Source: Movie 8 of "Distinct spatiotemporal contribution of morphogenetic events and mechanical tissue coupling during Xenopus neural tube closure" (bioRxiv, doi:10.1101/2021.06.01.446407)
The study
The authors film living Xenopus laevis embryos at neurula stages, while the flat neural plate becomes the neural tube. They follow tissue and cell movements, and ask what convergent extension (cell intercalation that narrows and lengthens a tissue), apical constriction (shrinking of the outer cell surface) and the neighbouring surface ectoderm contribute.

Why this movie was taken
It is the second of three example recordings of closure, with no knockdown or drug mentioned. One embryo fills a single panel, in one colour (cyan). The text says these recordings used membrane-targeted fluorescent markers, so cyan probably outlines cells; the caption does not name the marker. Label is uneven across the embryo in the first frame. Confocal imaging, 10x objective, room temperature; 3 min between frames, 59 frames. The frames carry no clock, scale bar or region labels; exact starting stage and the embryo's orientation are not stated for this file.

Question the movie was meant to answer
How do the shape and position of the neural plate, and the outer surfaces of its cells, change over time, and do caudal and rostral regions behave alike or differently?

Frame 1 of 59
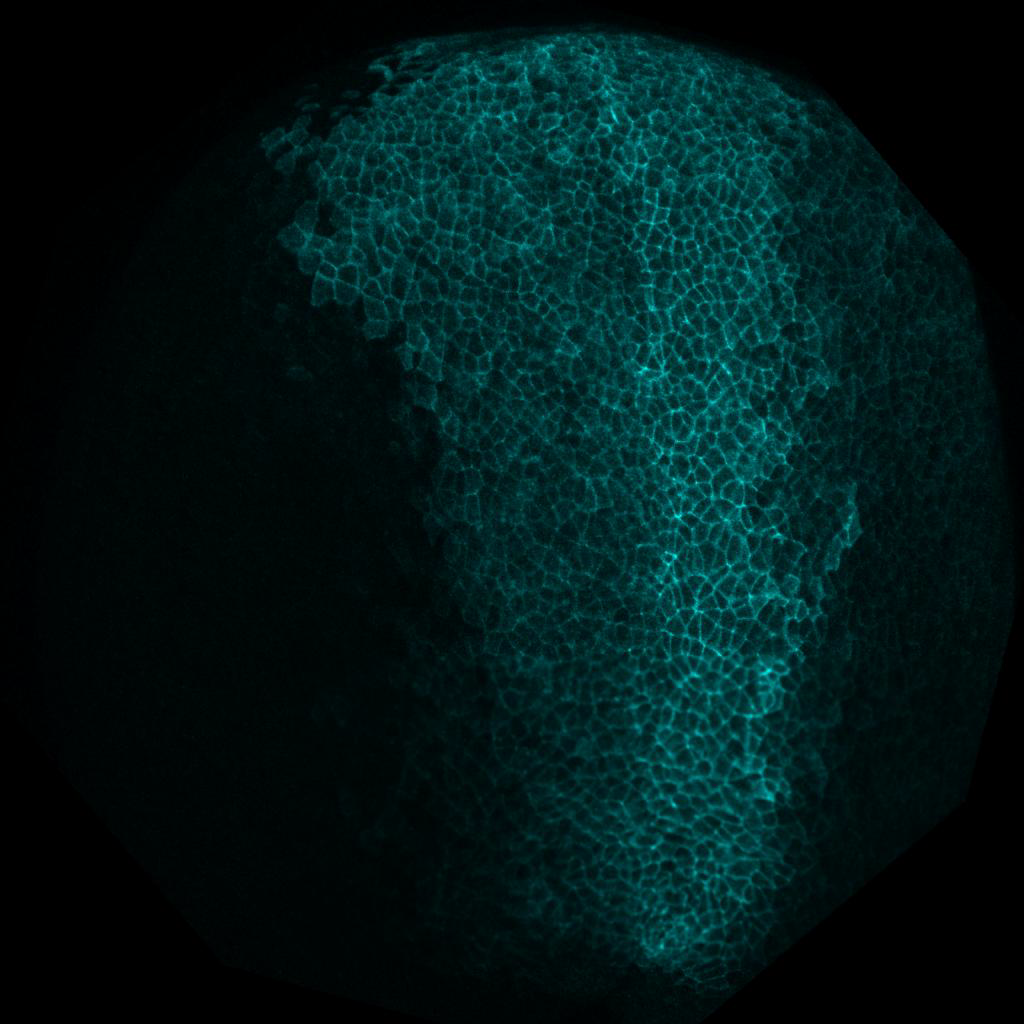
This embryo is at the neural plate stage, when a sheet of dorsal ectoderm is about to become the brain and spinal cord. In *Xenopus* the plate has a superficial epithelium, whose outer faces we see here, over deep cells. From other work, cells of the superficial epithelium also exchange neighbours, shrinking shared junctions that run mediolaterally and growing new ones along the axis, which narrows and lengthens the plate (PMC6115189); deep cells can add to this. Actomyosin shrinks apical faces, helping the sheet bend, while the surface ectoderm moves medially, apparently passively (PMC9868421). The movie asks how these behaviours combine over about three hours, and whether rostral and caudal plate differ.

For now the tissue looks open: the membrane marker, probably, outlines a continuous mosaic of polygonal cells, with no clear groove or paired folds. Most apical faces are still fairly broad, so strong, widespread constriction has not visibly begun. Cells look smaller and more crowded toward the narrow end of the labelled band, though the embryo's curvature foreshortens them there.

The jagged limits of the bright territory, and the lengthwise step in brightness within it, probably reflect which early blastomeres inherited the marker, so they need not be plate borders or the midline. The broader end may be rostral, where the plate is normally wider, but later shape changes must test that.

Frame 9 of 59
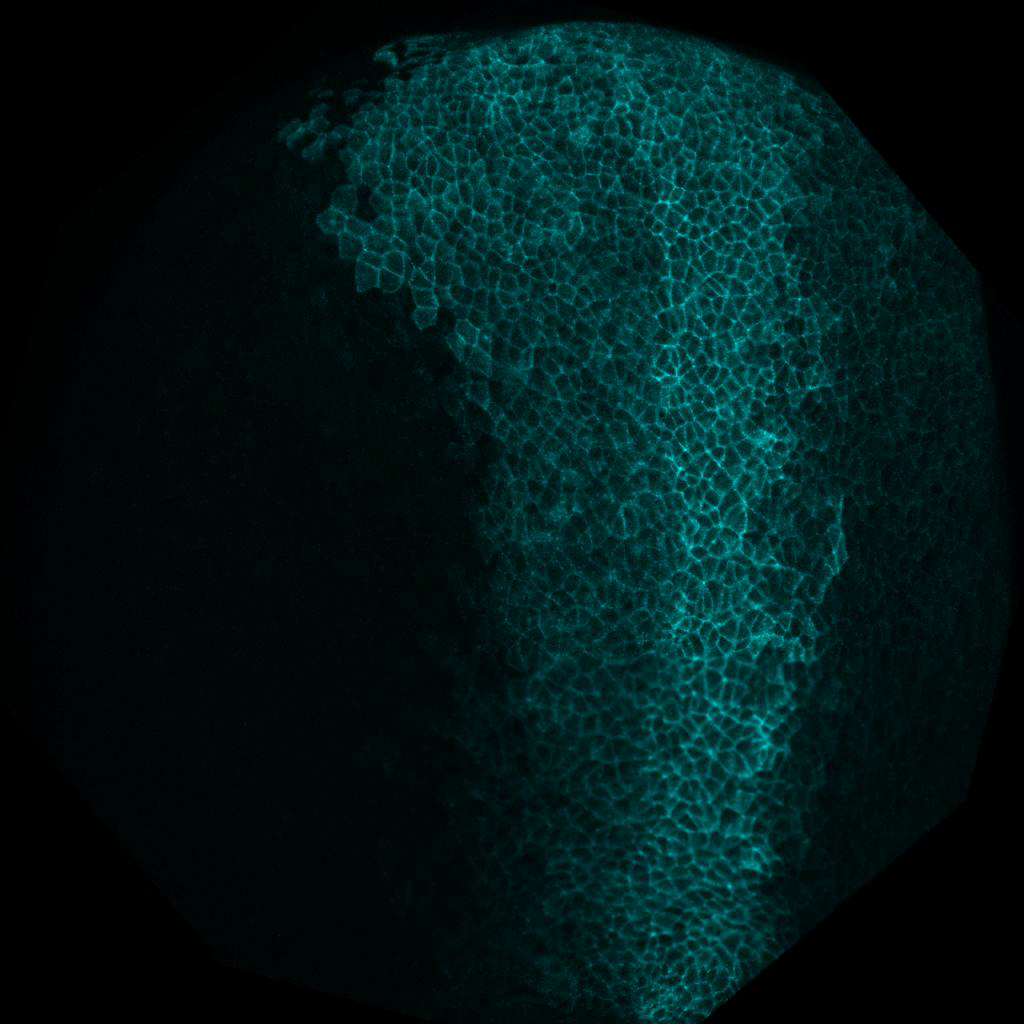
The plate is converging and extending, but only away from its broad end. Over 24 minutes the tracked middle and the part toward the narrow end each narrow by about 16% and lengthen by about 17%, so their exposed area hardly changes. The broad end narrows by only about 7% and lengthens by 5%, and moves slightly the opposite way. Strong lengthening toward the narrow end supports its being caudal, since from other work convergent extension shapes hindbrain and spinal cord rather than forebrain and midbrain (PMC9010020).

The apical faces in the middle keep nearly the same proportions although the sheet around them has become narrower and longer. The superficial cells are therefore probably exchanging neighbours themselves, and are not merely stretched by deep cells, which are not visible here. Single exchanges are hard to follow at this resolution.

Both flanks move toward the lengthwise label step, which argues against simple drift, although rolling over the curved embryo could exaggerate one side. The large cells at the broad end's flank advance as a coherent sheet, possibly surface ectoderm moving medially. Most apical faces remain open, with no continuous groove, so reshaping of the plate is outpacing any broad apical constriction.

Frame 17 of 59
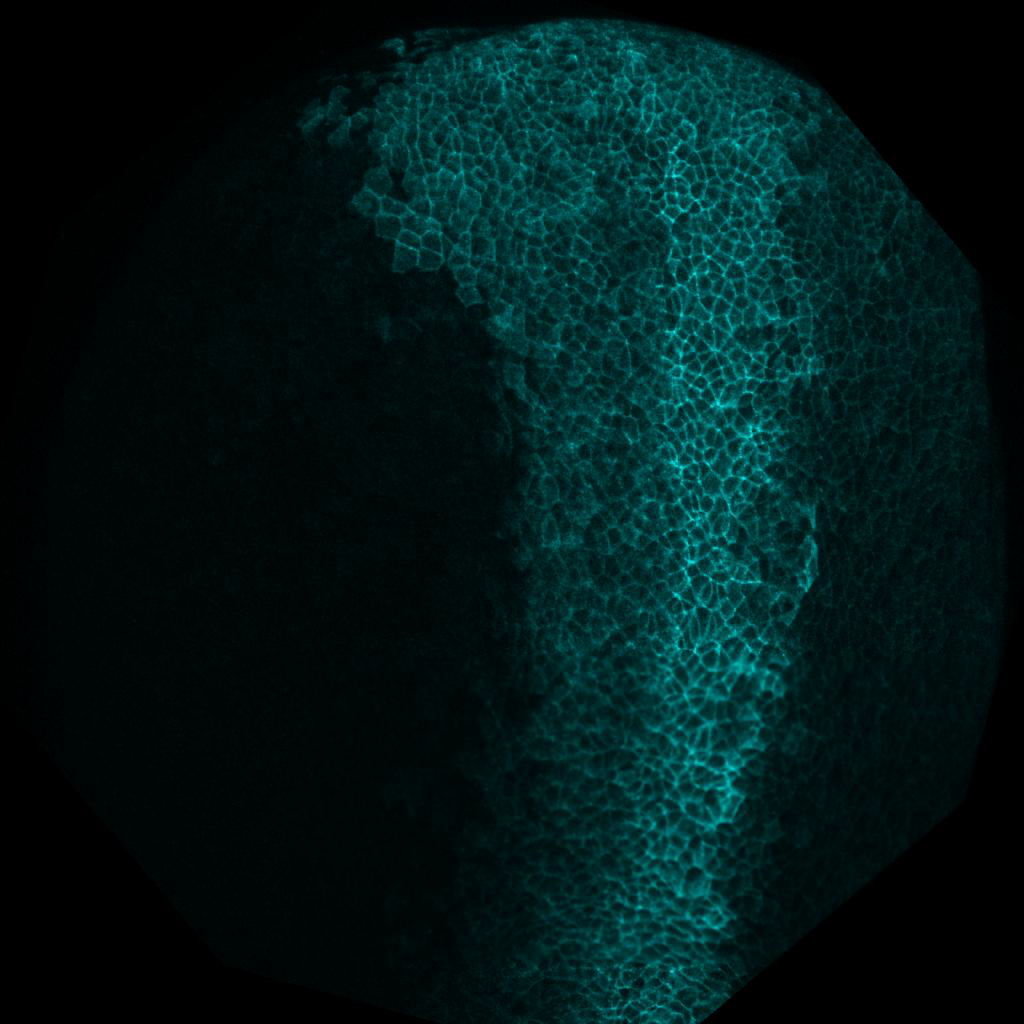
The caudal and middle plate keep converging and extending at much the same pace, while the rostral plate behaves differently. Tracked tissue in the middle and caudal parts narrows by another 16–20% and lengthens by 15–18%, with little loss of exposed area. The rostral plate narrows by about 10%, does not lengthen, and is carried rostrally. This contrast further favours the narrow end being caudal.

Since the start the middle has become about 30% narrower and a third longer, yet its apical faces are no more elongated along the axis. Rearrangement among the superficial cells is the likeliest explanation; in other recordings of this epithelium, mediolateral junctions shrink and lengthwise ones grow (PMC6115189). Deep cells may contribute out of view.

Some cells at the margin nearer the large ectodermal cells become slender and aligned lengthwise, so the plate border may be starting to reorganise. A fold is not established, because the plate keeps nearly all its exposed area. The large flank cells move medially and rostrally as a sheet; other work suggests such ectoderm is pulled by the remodelling plate rather than pushing it (PMC9868421). Many central apical faces remain open, so narrowing still does not require broad apical constriction.

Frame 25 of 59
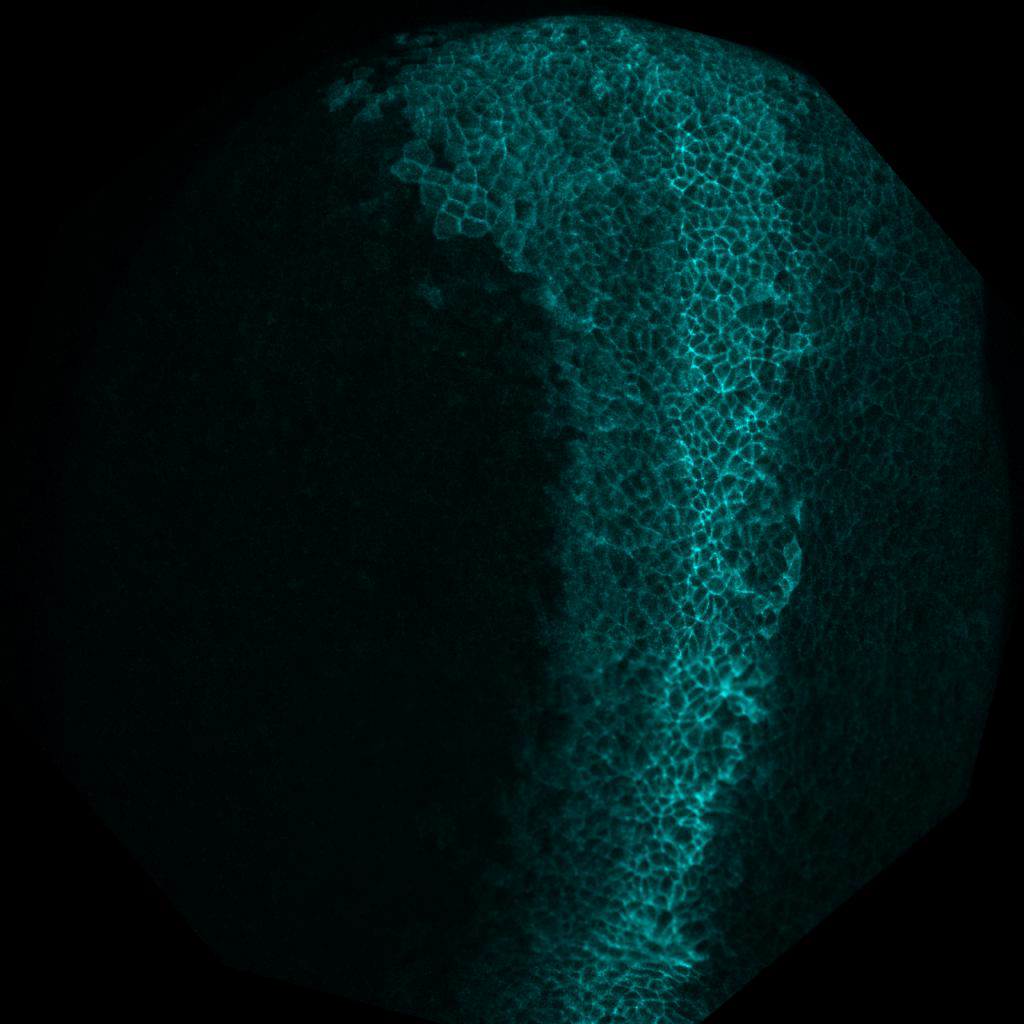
The caudal and middle plate continue convergent extension, and the exposed plate is now beginning to lose area. The middle narrows by about 19% and lengthens by about 14%; the caudal part does nearly the same. The rostral plate narrows by about 13% with no lengthening and slides further rostrally, so the two regions are being reshaped in different ways. Middle apical faces still show no extra lengthwise elongation despite the accumulated tissue strain, which fits continuing rearrangement of superficial cells.

The margin nearer the large cells travels farthest. The label step also shifts slightly away from that margin, so some of this lopsidedness is probably whole-embryo rolling. Both ectodermal flanks still approach each other.

At the broad end, the large flank cells move medially and rostrally without obvious shrinkage. A faint cell in the weakly labelled tissue beyond them travels in parallel, so that dark region is moving tissue, fitting a coherent surface ectoderm sheet.

Tracked patches lose roughly a tenth of their exposed area, slightly more rostrally, and small apical faces look crowded near the step. This could be early constriction, though compression or tilt over the curved embryo could do it too. Many neighbours remain open, and no closed seam is visible.

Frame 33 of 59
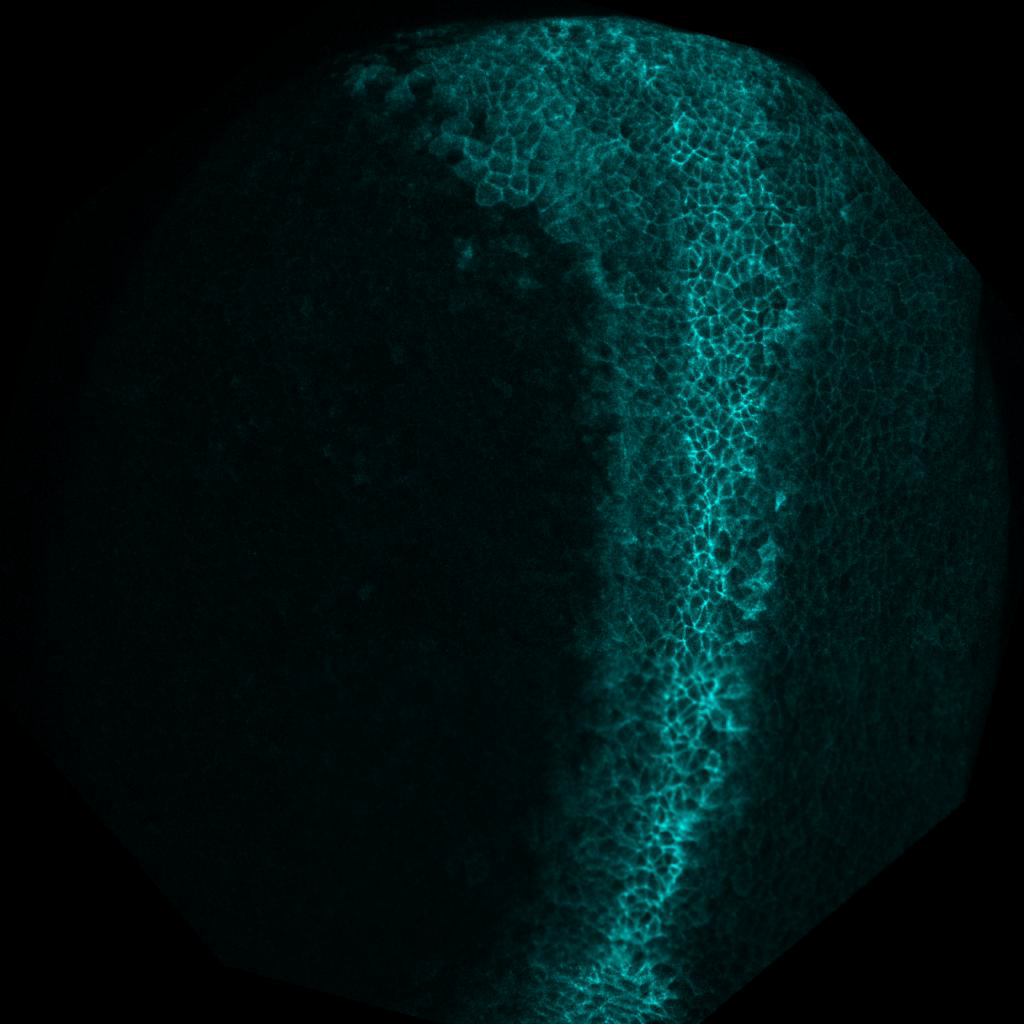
The plate is changing from convergent extension to a mode in which its exposed surface shrinks, and it is probably starting to roll up. The labelled middle loses a little over a fifth of its remaining width, but the amount lost is about the same as in each earlier 24 minutes, so narrowing has not sped up there. Lengthening is what falls off: about 8% in the middle, about 12% caudally and none rostrally. As a result, tracked patches in the rostral, middle and caudal plate all lose about a fifth of their exposed area.

Rostral narrowing, by contrast, is getting faster, and the ectoderm on its two sides now approaches more quickly than before. The large cells, and faint cells beyond their margin, travel medially and rostrally together, which supports a cohesive surface ectoderm sheet. The label step barely shifts, so rolling of the whole embryo is a minor factor here.

Small, crowded apical faces are now more common in the mid-length bright strip, especially along the step. Apical constriction is a plausible cause, but blurred, lengthwise-streaked margins suggest that some tissue is also tilting out of view, and depth cannot be measured. Many rostral faces stay open, and no closed seam is visible.

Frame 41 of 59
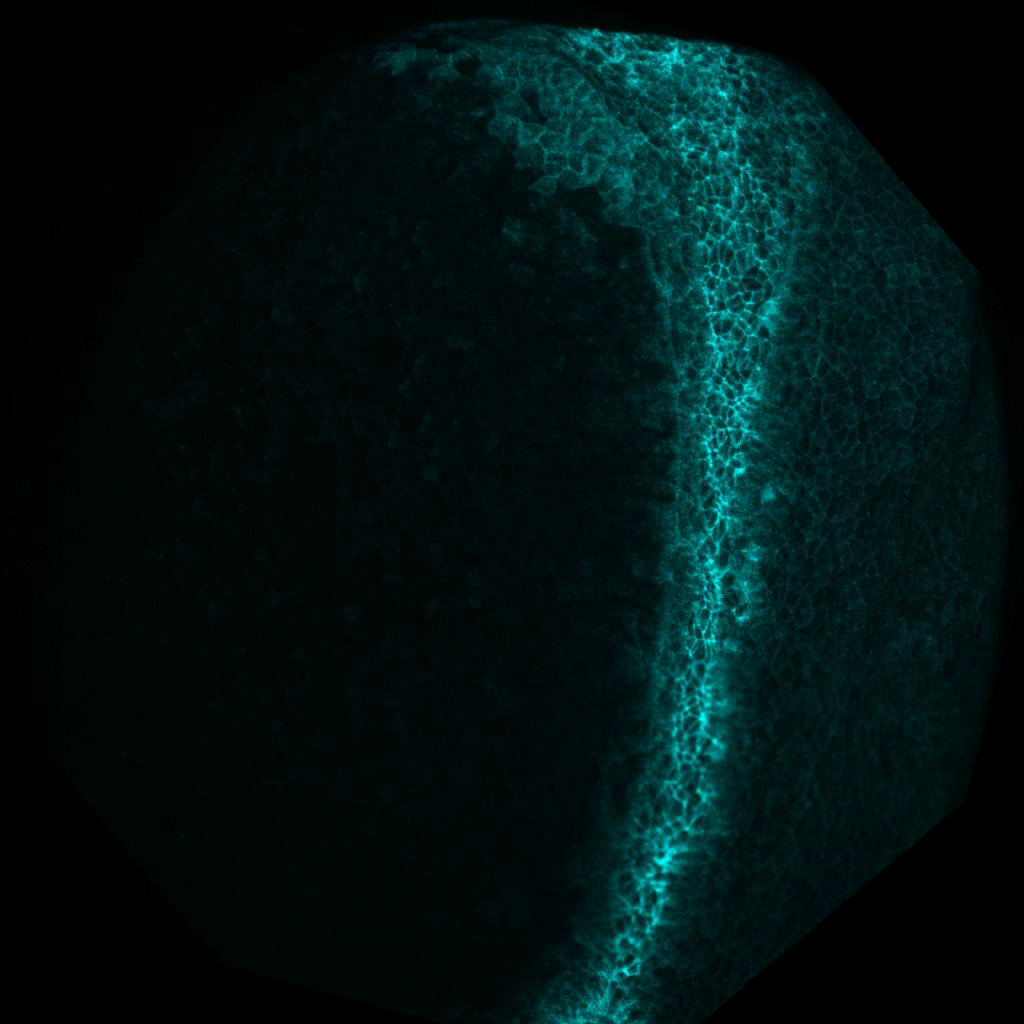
The neural plate is now visibly folding, and its exposed surface is shrinking at both rostral and middle levels. Tracked patches lose about a third of their area rostrally, in the middle and caudally, with only 0–8% lengthening, so narrowing is no longer mainly convergent extension. The middle loses 35–40% of its remaining width, but that is only slightly more in absolute terms than in earlier intervals. Rostral ectoderm on the two sides approaches clearly faster than before.

The weakly labelled flank between the step and the large-cell margin narrows most; it is probably tilting down and being covered by the advancing ectoderm. Two smooth, lengthwise borders with slender cells sharpen on either side of the rostral-to-middle plate, and an oblique crease appears between the large flank cells and the small bright cells rostrally. These look like neural fold edges, strengthening the case that the large cells are surface ectoderm. The opposite margin moves much less, and the step shifts slightly toward it, so slight rolling may add to the asymmetry.

Mid-length apical faces are small and crowded, and rostral bright-strip faces are smaller too, although several remain open. In other recordings apical areas shrink in both regions, more uniformly anteriorly and more variably posteriorly (PMC9010020). Here constriction, squeezing and tilt remain mixed. No closed seam is visible.

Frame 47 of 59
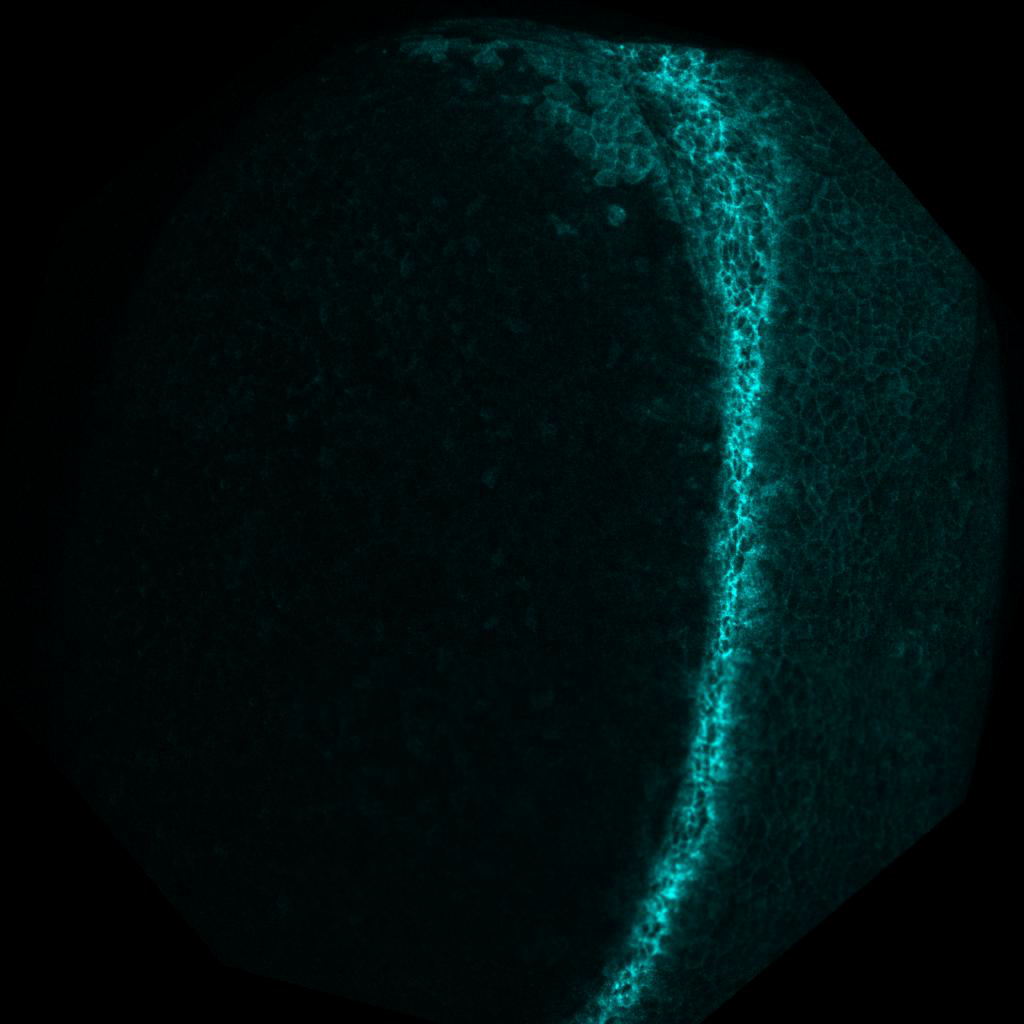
The neural groove is closing down to a slit along its middle length. In 18 minutes the exposed plate there loses roughly 40–50% of its remaining width, but the surface ectoderm on the two sides approaches at about the same speed as before: a steady advance takes a growing fraction of an ever narrower plate. The weakly labelled flank has almost vanished, so the ectodermal margin now lies against the bright strip. Blurred plate tissue just outside the opposite border also fades without moving far, which suggests plate cells are tilting inward and being covered from both sides.

The margin on the large-cell side travels much farther than its opposite. The strip's centre shifts the same way, so rolling of the embryo probably still contributes. The large cells keep moving medially and remain broad, as expected of a surface ectoderm sheet advancing with the fold.

Mid-length plate cells show tiny, often lengthwise-stretched apical faces between crowded membranes. Constriction, lateral squeezing or tilt could each produce this. Rostral patches also lose about a third of their exposed area, but the plate there began wider and remains a funnel with some open faces, so closure lags. Labelled plate cells still show along the slit, so fusion is not yet evident.

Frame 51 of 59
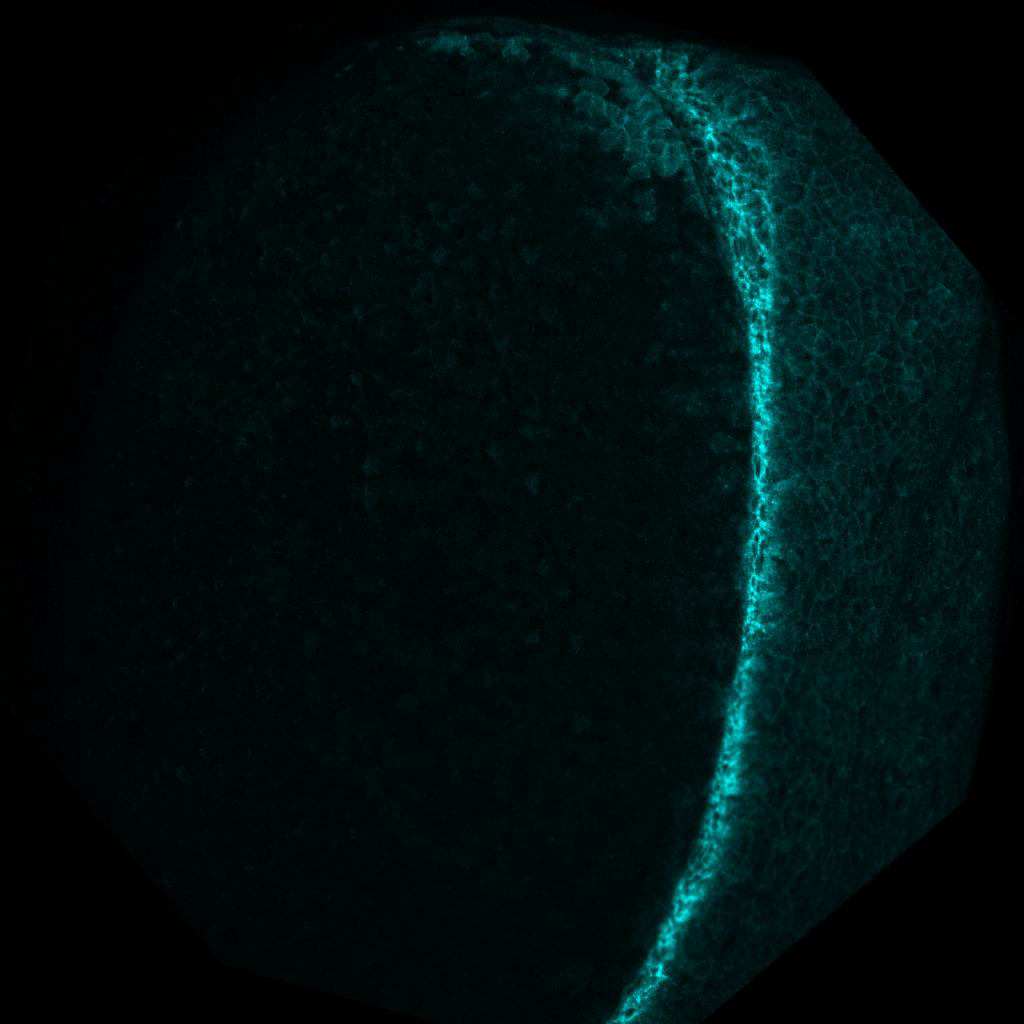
The rostral neural plate is now catching up, while the middle groove is closed down to a slit only a few small apical faces wide. In 12 minutes the rostral funnel loses roughly a quarter to 40% of its exposed width. The large ectodermal cells move medially with their fold, leaving only a thin band of slender cells between them and the bright plate. The mid-length slit narrows by about a quarter, and the ectoderm flanking it approaches a little more slowly than before. Closure is therefore uneven along the axis, with the rostral stretch just behind the oblique crease still widest.

Beside the slit, on the side opposite the large cells, blurred membranes fan out crosswise. These are probably plate cells tilted under the fold edge, or marginal cells drawn toward the midline; depth is needed to tell.

The caudal strip shifts bodily away from the large-cell side, so rolling still adds to that fold's apparent advance. A labelled line persists, so fusion is not shown.

